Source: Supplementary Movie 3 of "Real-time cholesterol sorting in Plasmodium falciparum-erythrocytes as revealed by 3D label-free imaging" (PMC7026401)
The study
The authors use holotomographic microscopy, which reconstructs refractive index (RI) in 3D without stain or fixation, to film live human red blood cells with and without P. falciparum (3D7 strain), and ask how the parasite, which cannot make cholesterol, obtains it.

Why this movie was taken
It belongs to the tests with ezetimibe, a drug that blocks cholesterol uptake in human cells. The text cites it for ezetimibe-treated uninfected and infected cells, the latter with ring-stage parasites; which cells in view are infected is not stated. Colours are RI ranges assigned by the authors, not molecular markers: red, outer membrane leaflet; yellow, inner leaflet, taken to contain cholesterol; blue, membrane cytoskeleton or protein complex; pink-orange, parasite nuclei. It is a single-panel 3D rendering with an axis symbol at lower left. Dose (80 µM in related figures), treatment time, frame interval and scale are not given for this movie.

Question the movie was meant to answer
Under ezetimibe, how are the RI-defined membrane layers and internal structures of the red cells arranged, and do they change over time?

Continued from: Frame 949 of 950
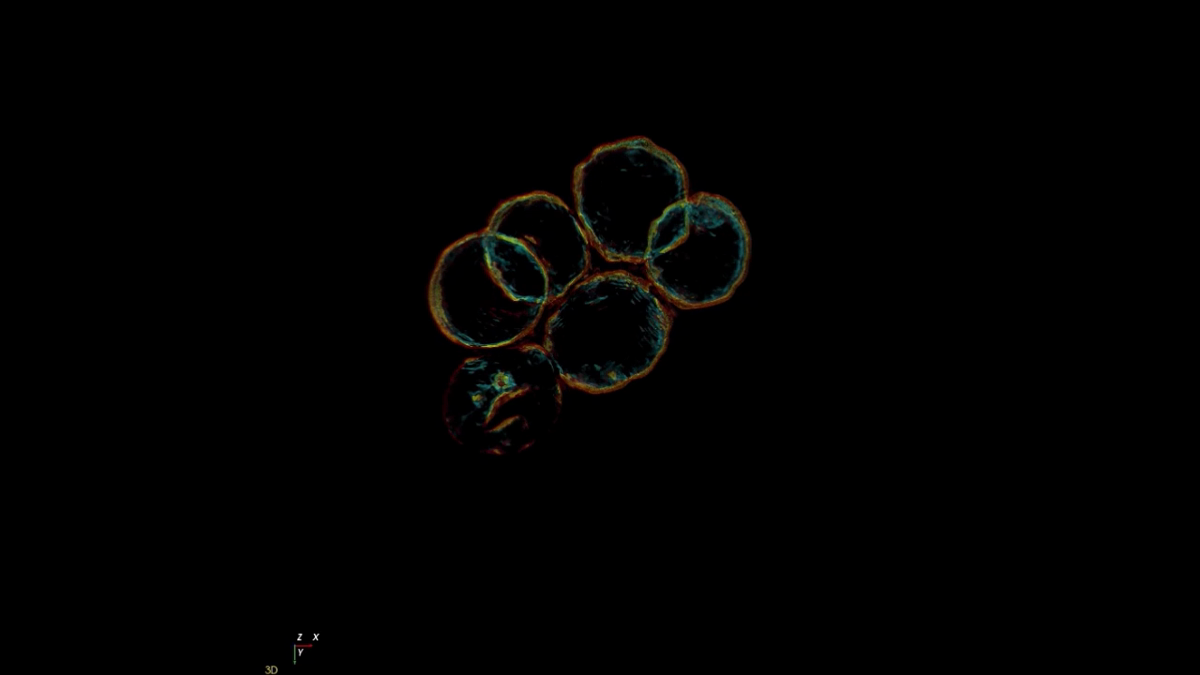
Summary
Mature red cells cannot make cholesterol or crawl: their spectrin-supported membranes exchange cholesterol with plasma, and fluid moves them. Six cells stay linked throughout, pivoting and turning as a group, while other cells drift past (frames 389, 545, 703). The large shift at frame 163 was probably mostly recentring. The paired cells slide over each other: the left-hand overlap deepens from about a sixth to two-fifths of a cell diameter between frames 1 and 949, and the top and rightmost cells go from touching to a clear lens, probably through adhesion. Five keep layered rims throughout. The leftmost cell's central arcs, probably its dimple, break up and fade by about frame 455. Lines at the central cell's shoulder are strong when the rightmost cell is close and weak when it moves off (frames 455, 681, 883), so optical mixing or bending by the neighbour probably explains them. The lowest cell differs: its rim is thin and its contents crowded. A clump at frame 1 becomes a knot by frame 163, then a persistent body nested as skeleton/protein range, inner-leaflet range and often a reddish core, with a smaller companion. These may be one or two ring-stage parasites, which must obtain cholesterol from outside themselves, but no nuclear-range signal is seen at any time point. Wavy rims appear around frames 839 and 949, so early crenation remains possible.

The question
Partly. Under ezetimibe, five cells keep outer-leaflet range outside inner-leaflet range, with patchy skeleton/protein range further in (frames 1, 455, 949). This order shows no progressive loss, although these bands are too thick to be resolved leaflets. Internal structures do change. The lowest cell's contents reorganise between frames 1 and 163, then persist as a variable body (455, 703, 949) while the streaks beside it slowly strengthen and its free rim fades at the end. Its rim briefly thickens near a passing cell at frame 703, so inner-leaflet range cannot simply be read as cholesterol. Supplementary Movie 2 of the same study shows a cell with a similarly thin, mostly outer-leaflet-range rim and a streak beside a shelled body, but there the body has a bright nuclear-range core. The resemblance supports infection here; the missing core leaves it unproven. Without matched untreated cells, confirmed infection or a time scale, the movie cannot show that ezetimibe caused any change or blocked cholesterol uptake.

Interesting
1. The lowest cell keeps a thin, mostly outer-leaflet-range rim for most of the movie, faintest from about frame 905. It may have lost haemoglobin through leakage or parasite digestion, lowering its refractive-index step. Low to moderate confidence, since tilt or focus could contribute. Integrating refractive index through each cell would estimate haemoglobin, and a DNA stain would test infection.

2. One curved streak lies beside the lowest cell's contents from early on (frames 1 to 95), and a second appears by about frame 275. Together their signal roughly doubles by frame 703 and gains inner-leaflet range, while the other cells' rims keep their layered order. They could be folded host membrane, the edges of a dimple, or parasite-associated membrane. I am fairly sure they strengthen, but unsure what they are. Labelling host membrane and a parasite vacuole protein, followed by correlative electron microscopy, would distinguish these.

3. Six cells stay linked and two pairs overlap more and more, while a visitor overlaps the central cell at frame 545 and leaves. Adhesion may therefore be selective, through plasma proteins or altered surfaces, although the visitor may simply have passed at another height. Low to moderate confidence. Controlled flow on treated, untreated, infected and uninfected cells, with and without plasma, would test it.

